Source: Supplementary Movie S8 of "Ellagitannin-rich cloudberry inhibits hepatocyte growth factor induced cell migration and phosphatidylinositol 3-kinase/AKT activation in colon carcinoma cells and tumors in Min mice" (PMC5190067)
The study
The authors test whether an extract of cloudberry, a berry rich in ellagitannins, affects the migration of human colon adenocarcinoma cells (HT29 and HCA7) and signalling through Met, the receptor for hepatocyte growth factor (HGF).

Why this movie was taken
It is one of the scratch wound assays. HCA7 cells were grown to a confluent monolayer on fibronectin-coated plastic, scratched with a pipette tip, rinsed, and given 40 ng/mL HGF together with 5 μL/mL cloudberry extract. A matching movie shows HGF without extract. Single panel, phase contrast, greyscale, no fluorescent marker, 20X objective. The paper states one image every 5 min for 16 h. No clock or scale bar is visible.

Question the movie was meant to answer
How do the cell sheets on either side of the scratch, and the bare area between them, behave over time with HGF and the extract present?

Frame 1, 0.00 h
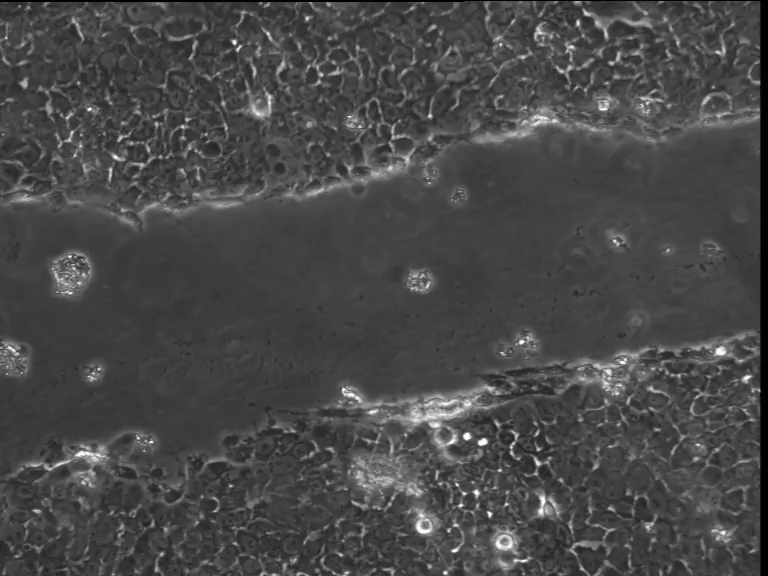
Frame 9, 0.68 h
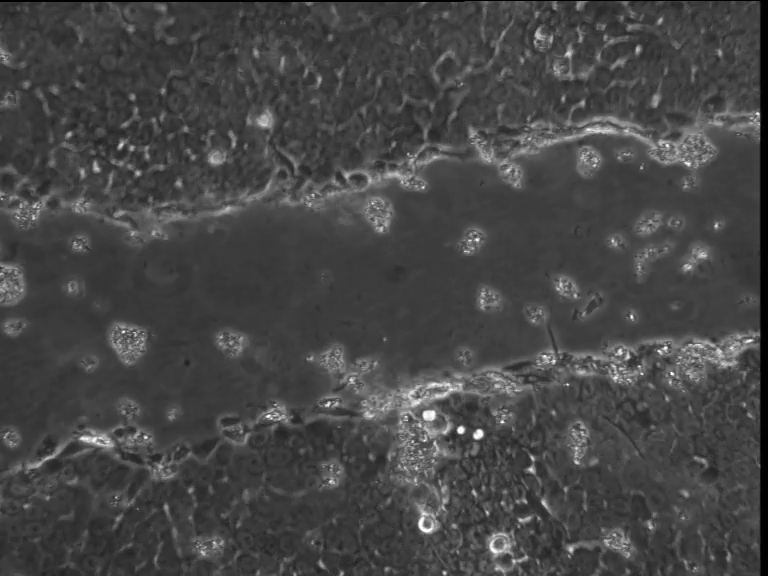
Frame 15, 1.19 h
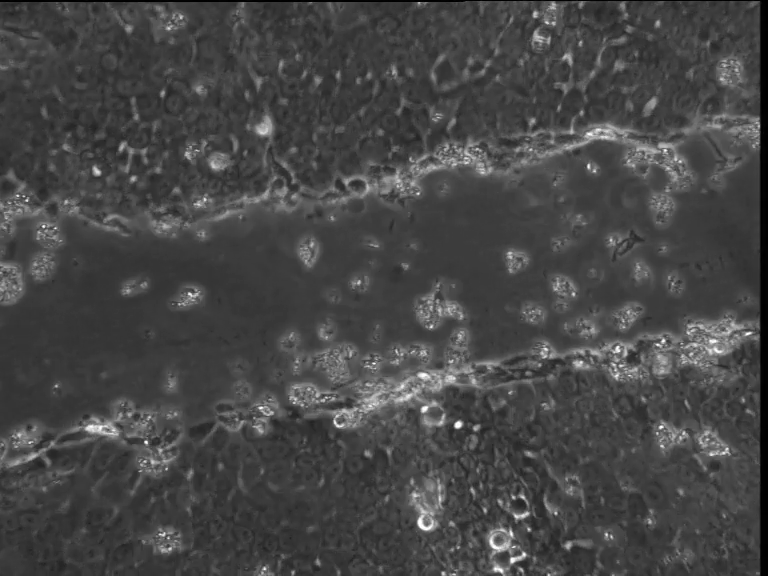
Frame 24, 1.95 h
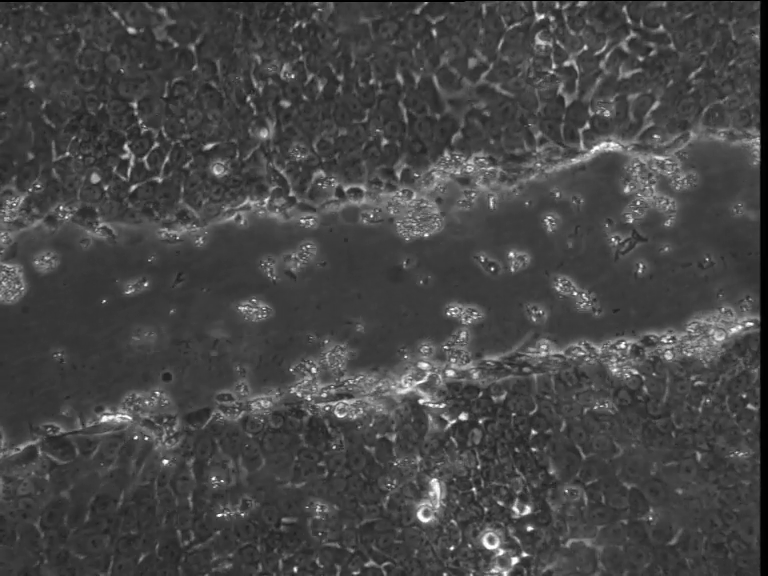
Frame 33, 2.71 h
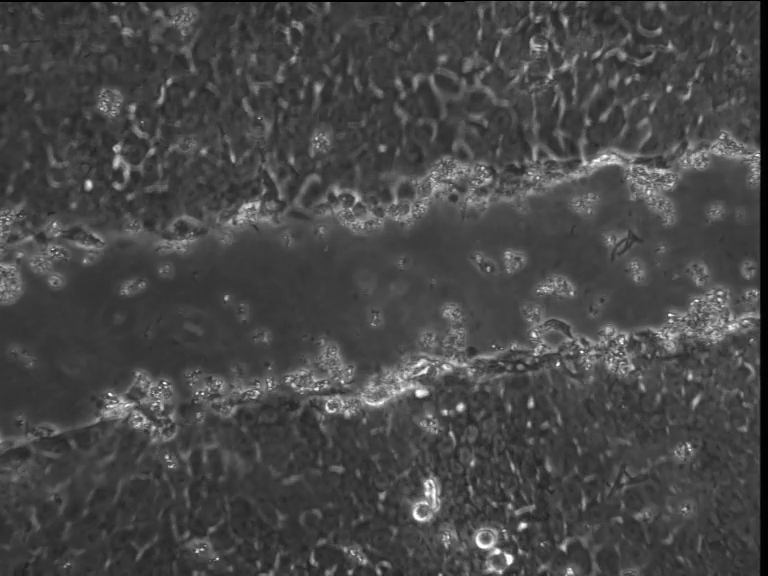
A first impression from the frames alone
Granular material is retained at wound edges and on bare substrate but hardly on intact epithelium. Seen: loose clumps cross the sheets and clear again throughout, while clumps in the gap become fixed and both margins become encrusted, ending as a thick seam between almost clean sheets. Known: tannins bind proteins readily, and the apical surface of colon epithelial cells can be covered by glycocalyx or mucin. Inference: material sticks to exposed matrix, dead cells or exposed basolateral surfaces, and moving margins also gather it. It could then mask fibronectin or Met ligand exactly where migration starts.

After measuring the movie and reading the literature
Berry-extract clumps lodge mainly at wound edges
In one film of a scratched colon-cancer cell sheet given cloudberry extract, drifting granular clumps almost never stay on the intact cells, seldom stay on the bare surface, and are kept most often at the wound edges, which end as a crusted seam.

The tests that would settle the cause (cell-free dishes, filtered extract, staining of the deposits) cannot be run on a film, and the automatic residence test alone does not separate gap from sheet. What follows concerns one HCA7 movie with HGF and extract, identified from Fig 3B.

Granular clumps drift over the whole field. In a strict test, 23 of 180 new clumps at the margins were still there after five minutes, 13 of 267 in the gap and 9 of 345 on the sheets. The gap and sheet intervals overlap. Viewing all nine sheet cases left two, both parts of large clumps beside the margin, so about 0.6% truly stayed; this audit was unblinded and the other zones were only sampled. At 30 minutes the automatic values are the same for gap and sheet, 2.6% each. A looser test kept 55 of 316 gap clumps at five minutes and 12 of 316 at one hour. Its sheet value, 39%, was higher, but the survivors viewed were nearly all cell borders and rounded cells.

So clumps seldom stay on intact cells, and the first reader overstated fixation in the gap: 83% leave by the next frame. Edges hold most at five minutes. The crust is visible in images and in one-hour minimum maps, yet edge texture shows no net rise; its contrast grows because the sheet fades.

Dependence on extract is likely but thinly sampled. On bare substrate 60 clumps arrived in 40 frames in HT29 with extract, against 7 and 0 in the two extract-free wounds. Whole-field counts are less clean because moving cells are counted. HT29 with extract has no heavy crust, and its automatic retention ran the other way, 11 of 47 on cells and edges against 3 of 58 on bare substrate, mostly from standing masses and cell features. The extract-free HCA7 wound also gathers bright debris at its seam.

My best explanation, at about even odds, is extract-dependent particulate that is held at ragged edges and swept together. Composition and adhesion chemistry are untested, and simple geometric trapping serves nearly as well. Masking of fibronectin or Met ligand has no support here; without HGF the extract does not slow HCA7 closure (Fig 3F).

The paper prints the crusted edges without comment in the legend and handles extra contours 'especially in cloudberry images'. The nearest paper I opened has bacteria ignoring an intact airway sheet but staying on wound-edge cells and exposed glass. What remains new is that pattern for passive clumps in an extract-treated wound.

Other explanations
1) Geometric trapping: edges are steps with loose flaps that catch any particle (about 45%, overlaps with the main reading). For: margin keeps more than bare substrate at 5 min (23/180 v 13/267); seam debris without extract in S6. Against: some clumps hold on flat bare substrate (12/316 for 1 h). No test here separates it from surface chemistry.
2) Mainly dead-cell or scratch debris (about 25%). For: the scratch makes debris; S6 seam debris. Against: few or no arrivals on bare substrate in S6 and S5 (7 and 0); paper reports no necrosis at this dose, data not shown.
3) The sheet-gap difference is a detection or audit artefact (about 20%). For: overlap at 5 min and equality at 30 min before audit. Against: viewed sheet clumps are gone in the next frame; sheets show only cell structures in minimum maps.
4) Deposits mask fibronectin or Met ligand and slow migration (about 5%, untested). Against: without HGF the extract does not slow HCA7 closure (Fig 3F), though this does not exclude an HGF-specific block; Met inhibition is described as rapid; blots used serum-free or low-serum medium.

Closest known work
PMC4816407 (opened, passages read) is the nearest: P. aeruginosa did not bind intact CFBE41o- airway monolayers; after scratching some stayed on dead cells along the wound, on nearby live cells and on exposed glass. Same: intact sheet refuses, edge and bare surface keep. Differs: living motile bacteria, airway cells, no extract. What is left as new: the same pattern for passive clumps in an extract-treated colon cell wound, in one movie.
Not opened (search openings only): PMC9585579, hydrolysable tannins precipitate albumin into insoluble complexes; PMC9688195, tannic acid reduces colorectal cancer cell adhesion; PMC553973, HGF-binding sites on fibronectin. Their relation to the deposits is a lead, not a test. Search was limited to openly licensed papers.

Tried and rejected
Low-threshold detection: 5022 events in 35 frames, mostly cell movement. Loose residence times went against the reading (sheet 39%, gap 17%); inspection showed static cell structures scored as clumps. Granular-energy persistence also went against it (sheet 51%, gap 31%) for the same apparent reason. The strict test gave gap and sheet alike at 30 min. Margin texture showed no net rise. S7 order reversed. First margin tracing misplaced the lower edge and was redone. Two scripts returned nothing.

